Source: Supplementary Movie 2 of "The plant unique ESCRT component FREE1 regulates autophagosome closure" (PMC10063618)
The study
The authors test what the plant ESCRT protein FREE1 does in autophagy in Arabidopsis. Autophagy is switched on with the chemical BTH, in some experiments together with ConcA (which blocks breakdown in the vacuole), or by starvation, and autophagosomes (double-membrane structures) are examined by light and electron microscopy.

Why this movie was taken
It follows autophagosomal structures live in seedlings carrying a dexamethasone (DEX)-inducible RNAi construct against FREE1, with DEX to lower FREE1 and with autophagy induced. The companion movie is the control. Green is YFP-ATG8e, which labels autophagosomal structures and can also be in the cytoplasm. Confocal imaging; the field is probably root cells. There is one main panel with an inset at top right, apparently an enlarged view of one structure. Scale bar 10 µm. The printed clock is absent in the first frame and reads 00:02:34:40 in the last, probably about 2 min 34 s. The exact inducing drug and frame interval are not given.

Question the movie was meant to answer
What shapes do the YFP-ATG8e structures take, and how do they change over time, when FREE1 is reduced?

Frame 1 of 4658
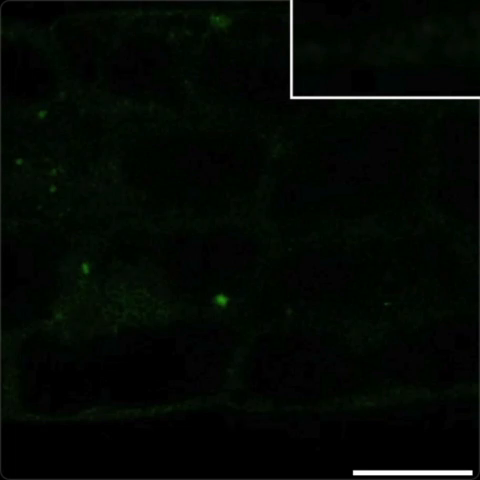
These are plant cells, probably in the Arabidopsis root, clearing their own cytoplasm by autophagy. In this pathway a flat membrane sac, the phagophore, grows at its rim, bends into a cup around cargo and seals into a double-membrane autophagosome, whose outer membrane then fuses with the vacuole. ATG8e is attached to lipid in the growing membrane, so YFP-ATG8e marks the structure from early phagophore onward, while unattached ATG8e stays diffuse. Sealing requires membrane scission at the closing rim, a job ESCRT proteins do in yeast and animal cells (PMC6548130, PMC6054611); lowering the plant ESCRT protein FREE1 tests whether autophagosomes still take shape and finish normally.

At the start, YFP-ATG8e is already concentrated in scattered bodies, consistent with induced autophagy. Several are small dots, one is slightly elongated, and the brightest compact body is about 1 µm across. The faint remaining signal follows thin cytoplasm along the cell edges, around dark interiors that are probably vacuoles, and fills a rounded patch about 5–6 µm wide beside the elongated body. That patch is probably the nucleus, since plant ATG8 proteins occur in both cytoplasm and nucleus (PMC12299205). The brightest body lies at the other end of the same cell. The enlarged view holds no distinct structure yet. No open cup or ring is resolved, so a dot could be a young phagophore, a finished autophagosome blurred or cut off-centre, or a cluster. A single frame cannot show whether closure is impaired.

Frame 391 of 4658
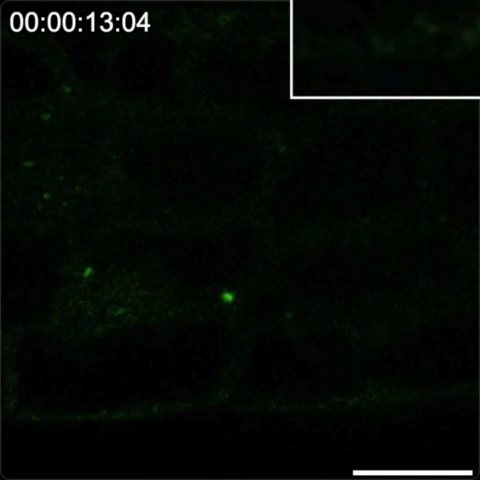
The ATG8e-marked bodies mostly persist and shift within the cytoplasm over about 13 clock seconds, with no resolved growth or closure. The brightest YFP-ATG8e body stays compact and moves only about half a micrometre. The elongated body beside the probable nucleus keeps its length, just under 1 µm, but changes its tilt, so it is probably turning; its brief two-lobed look could be a bent membrane or two touching bodies.

Smaller bodies in the neighbouring cell, one row farther from the outer wall, rearrange faster. One dot appears there within about 2 s, while a broader body in the deepest row in view fades nearly in place over several seconds. In the companion control movie one structure takes about two clock minutes to grow from a speck to a ring, so these changes more likely reflect movement through the thin optical section, probably carried by cytoplasmic flow, than new assembly or delivery to the vacuole. The enlarged region shows only patchy cytoplasmic signal. Persistence this short does not yet indicate a block caused by low FREE1.

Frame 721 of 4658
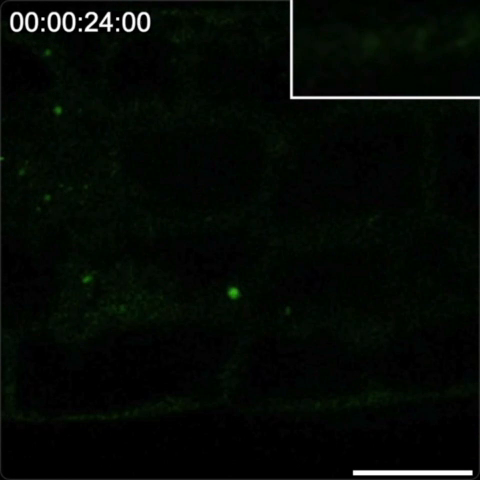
The ATG8e-marked bodies persist while their positions and outlines shift slightly, and none is seen to divide, merge or leave for the vacuole. The large YFP-ATG8e body drifts about 0.7 µm and now looks rounder, still without a resolved hollow centre. The elongated body keeps its length and tilts further, which supports turning over shortening.

The clearest change is in the neighbouring cell, where a small, slightly curved body moves about 1 µm in one direction and becomes a rounder, brighter dot. This could be a cup closing, but a cup turning its open face, or simply coming into focus, would look the same. Slow, steady drift suggests transport with the cytoplasm. The tiny dots around it reshuffle, probably by crossing the optical section.

The clock advances exactly one second per 30 frames, while fresh confocal images arrive only about every 0.8 clock seconds, so it may be playback time and speeds in seconds are provisional. No FREE1-related defect can be read yet.

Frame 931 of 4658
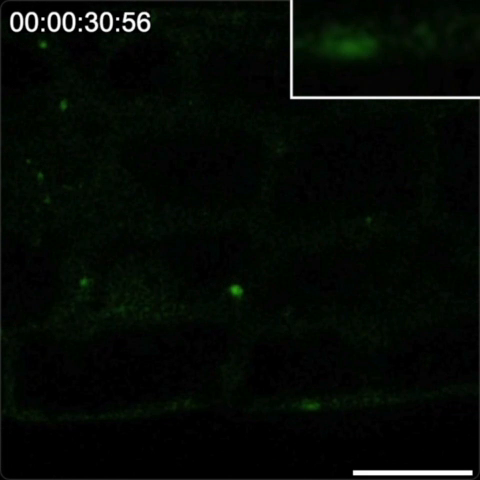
A YFP-ATG8e-rich body comes into view in the thin cytoplasm along the outer edge of an outermost-row cell close to the large body. It is either a phagophore starting here or, more likely, one drifting into the optical section. In the enlarged view, faint patches at this site brighten over about five clock seconds, look briefly two-lobed, then become one elongated body about 1.5 µm long. Lipid-linked ATG8e collecting on a growing membrane would brighten one place like this, and two patches joining is also possible. But in the companion control movie the marked structure takes more than a minute of clock time to brighten severalfold, which favours arrival in focus here. No cup or ring is resolved, so it says nothing yet about closure under low FREE1.

Elsewhere existing bodies mainly move. In the neighbouring cell, one dot drifts steadily about 1.5 µm, which supports transport with the cytoplasm. The large body barely shifts, the formerly elongated one looks rounder, perhaps turned end-on, and a small dot near the large body fades, probably leaving focus.

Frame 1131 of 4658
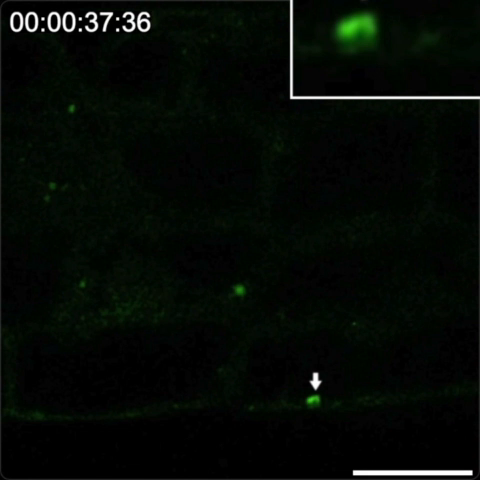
The YFP-ATG8e body at the cell's outer edge develops into a resolved arch, the first cup-like shape here, so it is probably a phagophore. It first brightens about threefold and draws in from an elongated patch to a compact oval about 1 µm across. A notch then appears on the side facing the outer wall, and the body becomes a curved band with its convex side toward the probable vacuole.

This order would fit ATG8e loading onto a membrane that expands and bends around cytoplasm. But the whole rise takes only about five clock seconds and then stops, and the body shifts about 0.5 µm inward meanwhile, so a ready-made cup rising into focus and turning side-on is the simpler reading. Weak signal across the open side may be the cup's wall out of focus. An open cup is a normal stage, so low FREE1 would show only if closure later fails.

The large compact body stays in place, somewhat dimmer. A dot in the deepest cell row moves off and passes out of the visible field, so its loss reports transport and not degradation.

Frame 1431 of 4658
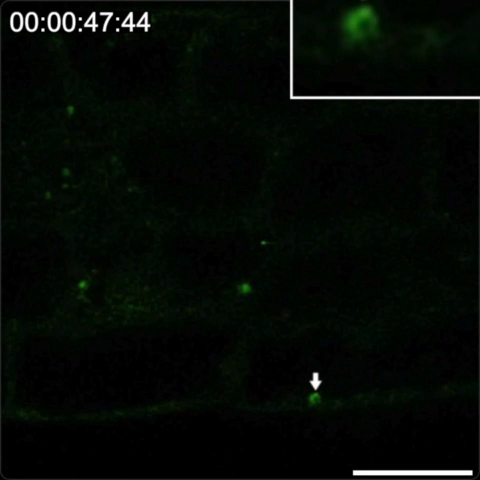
The phagophore at the cell's outer edge changes from an arch into a nearly complete ring about 1 µm across, as expected when a cup's rim extends and bends around a pocket of cytoplasm, or when a cup tilts its mouth. YFP-ATG8e first forms a notched band, then a C whose arms lengthen around the open side, and now surrounds a dim centre, with a thick wall toward the vacuole side and a weaker stretch on the opposite flank.

A ring in one optical section does not prove sealing: a cup turned with its mouth toward the viewer would look the same, and the final pore is too small to resolve here. So low FREE1 has not prevented this membrane from bending, but scission remains untested. The cup's total signal falls by roughly a third to a half as the ring forms. Diffuse signal in the probable nucleus stays steady, so bleaching does not explain this, and spreading the same ATG8e along the visible outline would not lower its total. Part of the cup has probably tilted out of the optical section.

Elsewhere, the large body shifts about 0.5 µm, and a dot in the neighbouring cell drifts about 1.5 µm, again fitting transport.

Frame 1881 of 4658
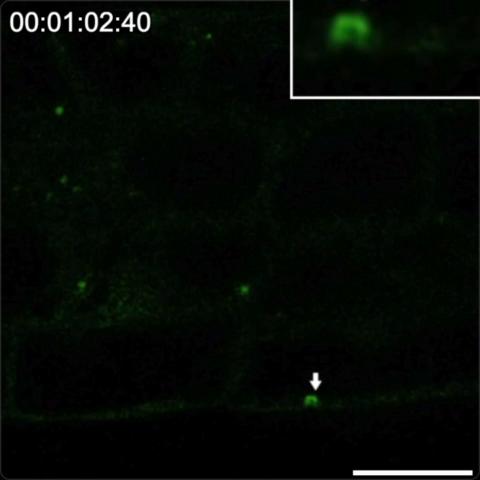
The phagophore at the cell's outer edge is still an open cup, so the near-ring seen before was probably a tilted view and not a step toward closure. YFP-ATG8e soon appears again as a bright dome, thickens into a slanted cap, and at about 58 s outlines a second, briefer near-ring with a weak outer side. It then resolves into a squared, inverted U about 1.2 µm wide. Its mouth faces the outer wall, as in the first arch, and the whole body shifts only about 0.3 µm. This coming and going fits a cup rocking in the thin cytoplasm; partial unbending of the membrane is possible too. The brighter signal could be added ATG8e or better focus.

Staying open this long would fit delayed closure under low FREE1, but the real elapsed time is uncertain and open cups also occur normally: in salt-treated wild-type roots about 43% of autophagosome profiles were open by electron microscopy (PMC11187125).

In the neighbouring cell, one dot rests for most of the interval, then moves about 1 µm, suggesting intermittent transport. The large body hardly moves.

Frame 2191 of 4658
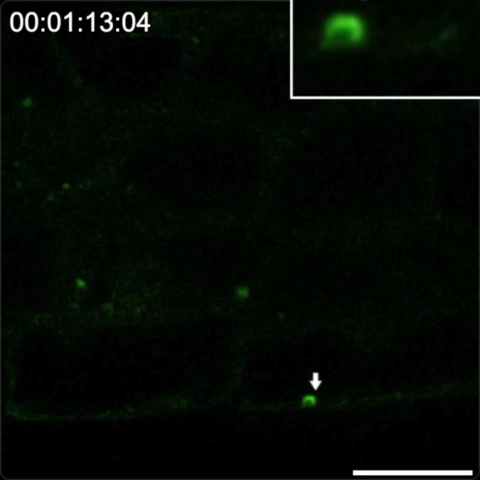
The phagophore at the cell's outer edge stays an open cup and does not progress to a stable closed ring. YFP-ATG8e briefly runs almost all the way around a dim centre, then returns to a cap, a lopsided C and finally a bright, smooth arch about 1.2 µm wide, its mouth still toward the outer wall. This further passing near-ring supports the view that the cup is rocking, since a sealed autophagosome should not reopen. The weak signal across the mouth could be the cup's out-of-focus rim. The stronger final arch may mean more ATG8e or better focus, but its width is nearly unchanged, so further growth is not evident. Prolonged openness remains compatible with a closure defect under low FREE1, without proving one.

In the neighbouring cell, one body travels about 2.5 µm in two main steps separated by a near-pause, strengthening the case for intermittent transport, perhaps along the cytoskeleton. The large body barely moves but looks more diffuse, probably from focus.

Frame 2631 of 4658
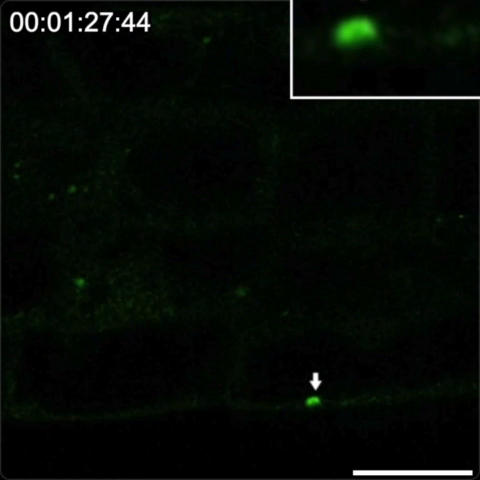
The phagophore at the cell's outer edge remains cup-shaped through most of the interval, then becomes a thicker, shallower cap with its cavity largely hidden, and no stable ring forms. YFP-ATG8e first keeps its inverted-U outline, with the weak signal across the mouth coming and going. The arms then appear shorter, and the body ends as a slanted cap displaced only about 0.3 µm along the thin cytoplasm. Since a similar cap earlier gave way to an open arch, the cup has probably tilted again so that its wall overlaps the cavity. Real flattening, or closure around a space too small to resolve, would look similar. The cup's total signal rises by about a fifth while its width stays nearly constant, so ATG8e stays on the membrane without resolved growth, and there is no sign yet of delivery to the vacuole. This still fits slow closure under low FREE1, without proving it.

The large body dims in place, probably by leaving focus; bleaching is unlikely, because diffuse signal in the probable nucleus of the same cell stays steady. The once elongated body beside that nucleus is now the brighter of the two and barely moves, a reminder that transport differs from body to body.

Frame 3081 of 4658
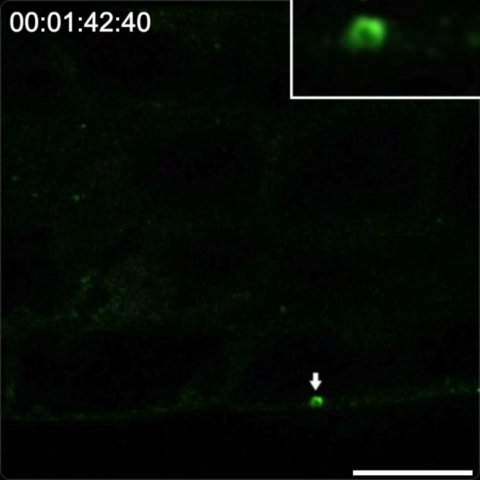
The phagophore at the cell's outer edge is still an unsealed cup that keeps changing the face it shows, ending as a compact near-ring. Its cap soon gives way to a clear arch, which corrects my doubt last time: the cavity had been hidden by tilt, not lost by flattening or closure. YFP-ATG8e then outlines a C with a curled lower arm, an arch again, a thick slanted band, and finally a rounder outline about 1 µm across. This last shape has a dim centre and a weaker wall toward the outer side. Earlier near-rings reopened, so this one probably marks another turn of the cup; it counts as progress toward closure only if it persists. The cup shifts about 0.3 µm and keeps its ATG8e, again compatible with delayed scission under low FREE1, but not proof.

The large body has almost faded away in place, probably through focus, since diffuse signal in the probable nucleus of its cell has not dimmed, while a small dot beyond that cell's end wall holds its position. The body beside the nucleus briefly sharpens, then becomes diffuse and shifts about half a micrometre, most simply by leaving focus.

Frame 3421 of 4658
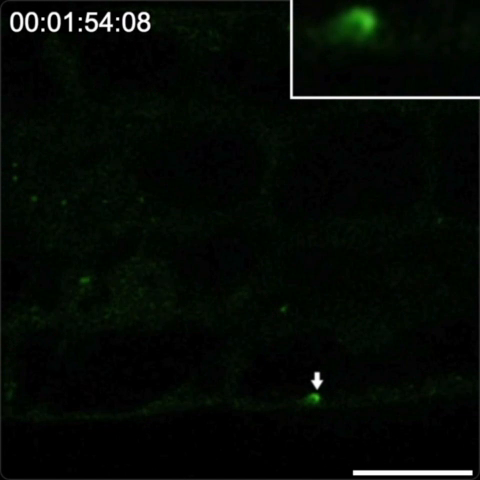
The phagophore at the cell's outer edge opens out again from its near-ring, so that shape was another view of a turning cup and not closure. YFP-ATG8e soon forms a thick cap with its mouth toward the outer wall, then a slanted C, an arch, a dimmer oval that nearly closes around a partly filled centre, and finally a lopsided hook. The cup shifts about 0.3 µm toward the probable vacuole but stays in the thin cytoplasm.

One flank is now bright and sharply curved while the other fades into diffuse signal along the cytoplasm, most simply because the cup is tilted and its far wall lies out of focus. Unequal ATG8e or a distorted rim is possible. The membrane keeps its ATG8e without resolved growth or sealing, still compatible with delayed scission under low FREE1.

The body beside the probable nucleus, which had become diffuse, sharpens somewhat in place, supporting a focus change over loss. The small dot near the faded large body persists and brightens slightly.

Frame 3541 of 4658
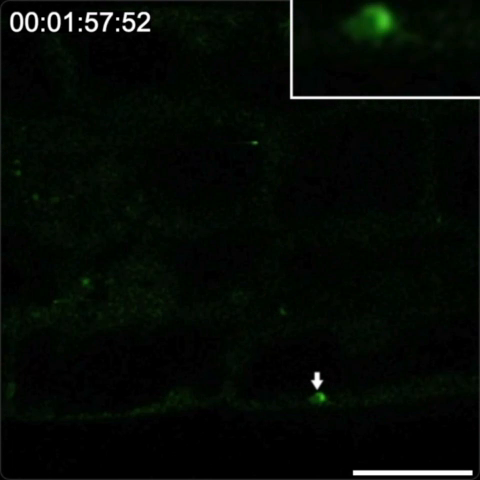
The phagophore at the cell's outer edge is still tilted and partly hidden, with no sign of sealing or of delivery to the vacuole. YFP-ATG8e first outlines a low arch over a dimmer pocket. The outline then draws into a compact, bright cap, and finally becomes a thick curved flank with a weak, diffuse lobe on the other side. The cup slides about 0.3 µm along the thin cytoplasm, bright flank leading, so it is probably being nudged by the cytoplasm as it turns. The weak lobe is most simply the rest of the cup lying out of focus. The compact stage could be mistaken for closure, but similar caps have reopened before, so sealing remains undecided. Unequal ATG8e loading along the membrane becomes a little more plausible because the same flank stays brightest, though a steady tilt would also do this.

The body beside the probable nucleus and the small dot near the faded large body stay almost in place, so these structures are not being carried off quickly.

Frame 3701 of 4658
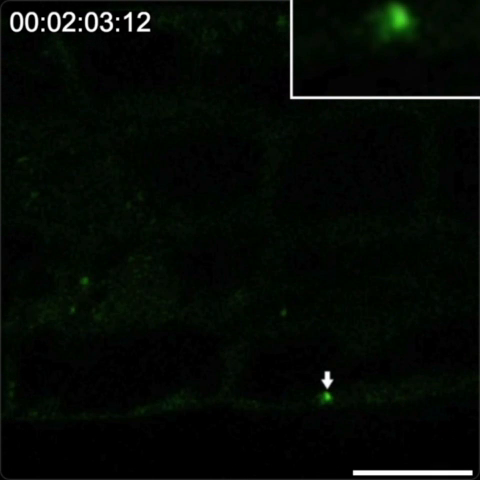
The phagophore at the cell's outer edge slides another 0.5 µm or so along the thin cytoplasm, in the same direction as before, and ends as a compact body with its cavity hidden. The drift is gradual, as expected if slow cytoplasmic movement is carrying it. YFP-ATG8e passes through a dimmer arch and a hook-like cap, then concentrates in one bright, thick spot with a diffuse skirt where the weaker lobe had been. This is most simply the cup swinging round so that its strongest wall is seen edge-on while the rest lies out of focus. Shrinkage or closure into a small vesicle would look similar, but earlier compact views reopened. ATG8e is retained and delivery to the vacuole is not seen, so a scission delay under low FREE1 remains possible but unproven.

The small dot near the faded large body and the body beside the probable nucleus stay in place. Several fainter dots in the neighbouring cell fade at about the same time, which suggests a slight focus change more than simultaneous degradation.

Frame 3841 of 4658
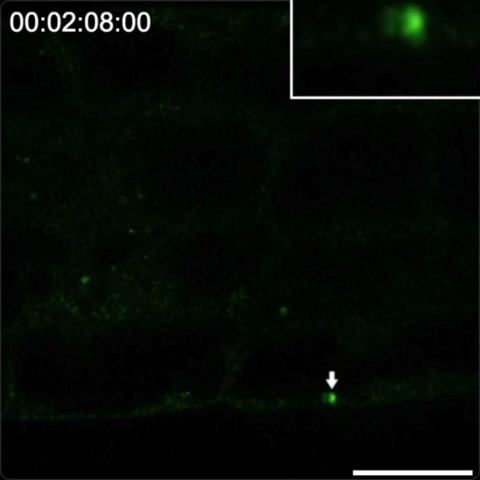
The phagophore at the cell's outer edge still shows two unequal sides, which argues against the compact view last time being shrinkage or closure into a small vesicle. YFP-ATG8e moves from a thick spot with a diffuse skirt, through hook-like outlines, to a strong upright lobe about 1.1 µm long beside a much weaker one on the trailing side, with a narrow dim gap between them. This is most simply a tilted cup with one wall in focus, its opposite wall largely out of focus, and cytoplasm between. Unequal ATG8e along the membrane, or a second small body touching it, remains possible.

The structure creeps another 0.4 µm or so in the same direction, strong side leading, so slow cytoplasmic transport probably continues. It keeps its ATG8e without resolved sealing or vacuolar delivery, so the low-FREE1 question stays open.

The small dot near the faded large body and the body beside the probable nucleus hold their places; a faint companion of the latter disappears early, probably by leaving focus.

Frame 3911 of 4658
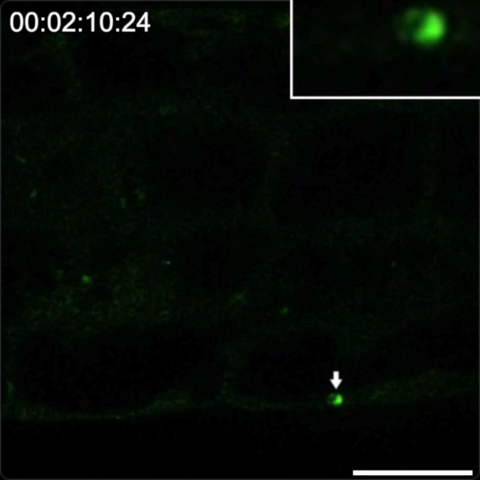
The phagophore at the cell's outer edge turns enough to show its two unequal sides as parts of one curved membrane, which weakens the earlier idea of a second body touching it. YFP-ATG8e first keeps its strong and weak lobes, then gathers into a compact spot with a short skirt. It ends as a thick, bright leading wall joined along one side to a thin, faint arm that curls around a dim pocket. The whole is still about 1.2 µm across, as expected for a cup swinging its cavity back into view without growing. The faint arm could be out of focus or could carry less ATG8e. This near-ring says nothing about sealing, since earlier ones reopened.

The cup advances about 0.45 µm in just over two clock seconds, roughly twice its recent speed, so the flow or pull on it is uneven. It keeps its ATG8e, so delayed scission under low FREE1 is still possible but unproven. The small dot near the faded large body dims briefly in place, probably through focus, and the body beside the probable nucleus stays put.

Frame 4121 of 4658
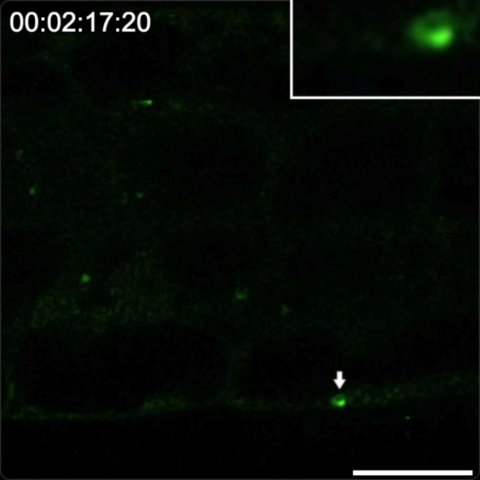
The phagophore at the cell's outer edge rolls over within the thin cytoplasm and still shows no settled, even ring. The strong YFP-ATG8e wall starts on the leading flank, thickens and briefly hides much of the cavity, then swings toward the outer wall. It ends as a tilted bowl, with a faint arm arching over a dim pocket that faces the probable vacuole. The first arches had the opposite orientation, so the bright wall seems to travel with a turning cup. A fixed focus effect would not follow it round this way, so it is now likelier that ATG8e, or the amount of membrane in view, is truly greater on that side. The faint arm may be thinner rim or a partly out-of-focus wall, so closure under low FREE1 stays unresolved. The cup moves about 0.4 µm over seven clock seconds, so its drift slows.

A diffuse body beside the persistent small dot becomes clearer in place, probably through focus. A thin streak flashes at a distant cell edge, perhaps a fast-moving body smeared during scanning.

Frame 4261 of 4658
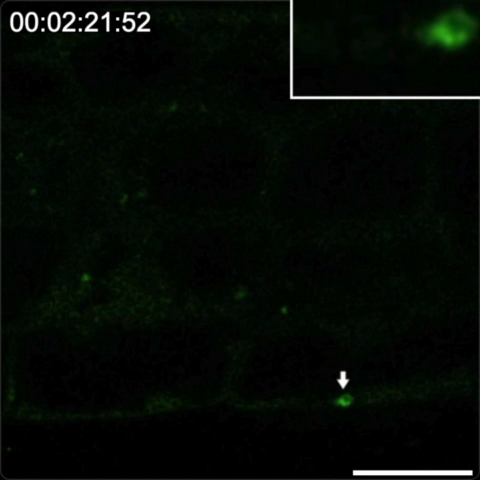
The phagophore at the cell's outer edge keeps rolling and ends as the most evenly outlined near-ring for some time, though still not demonstrably sealed. The strong YFP-ATG8e wall starts on the leading, outer side, spreads into a bowl along the outer wall, and finishes heavier toward the trailing side. A dimmer arm curves round the leading and vacuole-facing sides, enclosing a dim pocket. This continues the earlier turn in the same direction, which supports rotation of a lasting cup. As the brightest spot has spread into a broader, dimmer wall, part of its strength was probably overlapping membrane seen edge-on, so the case for truly unequal ATG8e loading is weaker than I suggested.

The cup moves about 0.5 µm farther in its usual direction, with a faint trailing tail that may be out-of-focus membrane or nearby cytoplasm. Earlier near-rings reopened, so only persistence would favour closure; delayed scission under low FREE1 remains unproven. The small dot near the faded large body sharpens in place, probably through focus.

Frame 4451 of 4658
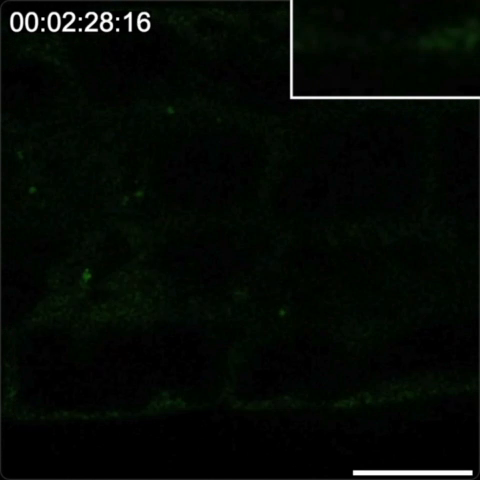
The phagophore at the cell's outer edge drops out of view without having shown a lasting ring. Its near-ring is soon replaced by a compact, blurred body with a trailing skirt, so that outline again does not count as closure. YFP-ATG8e stays fairly strong at first, then weakens over about three clock seconds almost in place, leaving only patchy signal like that of the surrounding cytoplasm.

Blurring before gradual loss fits the cup sinking out of the optical section. Removal of ATG8e from the outer membrane, or sealing and vacuolar fusion, could also dim it, but no body is seen entering the probable vacuole. The small dot near the faded large body persists and the body beside the probable nucleus becomes longer and two-lobed, so any focus loss is probably local to the cup. Its departure mirrors its arrival, which took only about five clock seconds and was also most simply a focus change. The cup's fate under low FREE1 therefore remains unknown.

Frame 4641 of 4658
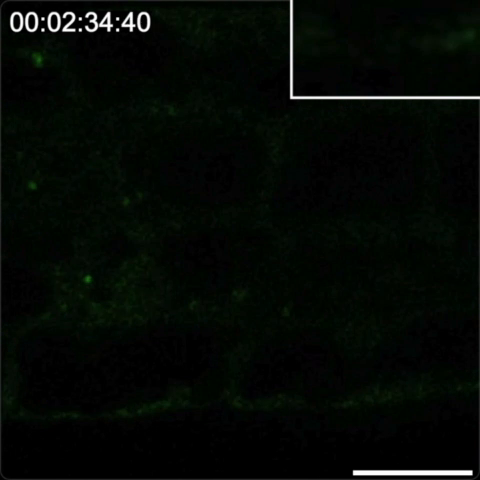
The phagophore that had dominated the outer cell edge does not return, so its fate stays open: only patchy YFP-ATG8e, like that of the surrounding cytoplasm, remains at its last position. In the next outermost cell, across the shared end wall, a thicker pocket of cytoplasm flattens and slides about 1 µm along the outer edge. Cytoplasm in this thin layer is therefore mobile, but this particular movement lies in another cell and cannot have carried the cup away. No body is seen entering the probable vacuole.

The body beside the probable nucleus quickly changes from two-lobed to compact and then holds its place. A second body leaving focus, or one body turning, explains this better than closure. The small dot near the faded large body dims near the end, while another body appears abruptly in a distant cell, too fast to read as assembly.

Overall, the movie shows a lasting, ATG8e-rich cup that turns without a stable ring. That is compatible with impaired sealing under low FREE1, but comparison with the control and electron microscopy is needed to test it.

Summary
In autophagy, a phagophore grows, bends into a cup around cytoplasm and must be sealed by membrane scission before it fuses with the vacuole. YFP-ATG8e marks its membrane. Clock times here may be playback time. At the start, these FREE1-RNAi cells already hold compact ATG8e bodies, which mostly persist, drift or pass through focus; diffuse signal in one cell's probable nucleus stays steady, so their fading is not bleaching. Between about 24 and 31 s, ATG8e gathers in the thin cytoplasm at one outermost cell's edge. It reaches full strength within seconds, more like a body entering focus than one being built. It shows an arch by about 36–38 s and a near-ring about 1 µm across at 47 s. The arch then returns, and until about 2 min 22 s arches, caps, hooks and near-rings alternate, roughly 1.1–1.5 µm across. Total signal rises and falls without lasting gain, most simply because a cup is turning. From about 1 min 54 s the cup also slides along the cytoplasm, about 2.6 µm in all. By about 2 min 28 s it has faded, probably by leaving focus, with no vacuolar delivery seen.

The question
The movie answers the question partly. With FREE1 lowered, YFP-ATG8e forms compact dots, short rods, two-lobed bodies and one well-resolved cup. The cup appears as an arch (frame 1131), near-ring (1431), inverted U (1881), near-rings again (1753, 2177, 3081, 3337) and an unequal-sided near-ring (3911). These outlines reverse repeatedly, so the movie shows a lasting cup-like structure with no stable ring. In the companion control movie the marked body stays in place, gains ATG8e more than tenfold through the clip and becomes a ring about 1.5 µm across only near the end, where one image is held for the last 5 s. The contrast fits failed or slow sealing under low FREE1. It does not prove it: each movie follows one structure, tilt can imitate open and closed forms, the final pore is below resolution, and the cup is lost from view (4451–4641). Open profiles are also common in wild type, about 43% in salt-treated roots (PMC11187125). Counts, electron microscopy and a biochemical closure test are needed.

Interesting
First, the cup seems to rock in place, then roll as it slides along the outer edge, at uneven speed. It could be loosely tethered to ER, cytoskeleton or vacuolar membrane, and turned by cytoplasmic flow; in ESCRT-mutant yeast, unclosed autophagosomes collect on the vacuolar membrane (PMC10607680). I am moderately sure it turns, but unsure of any tether. Fast volumetric imaging with ER, tonoplast and actin markers, with and without actin disruption, would test this.

Second, one wall is much brighter from about 1 min 54 s and seems to travel with the turning cup. ATG8e could be loaded unequally, or overlapping membrane could lie edge-on. My confidence in true asymmetry is low. A second, general membrane marker imaged in three dimensions, compared with controls, would separate these.

Third, one body in a cell two rows inside the outer wall moves about 2.5 µm in steps with a pause, while the body beside the nucleus in the next cell hardly moves. This could reflect intermittent cytoskeletal transport or different attachment states. I am fairly sure of the uneven motion in this optical section, but not its cause. Tracking with actin or microtubule markers and inhibitors would test it.

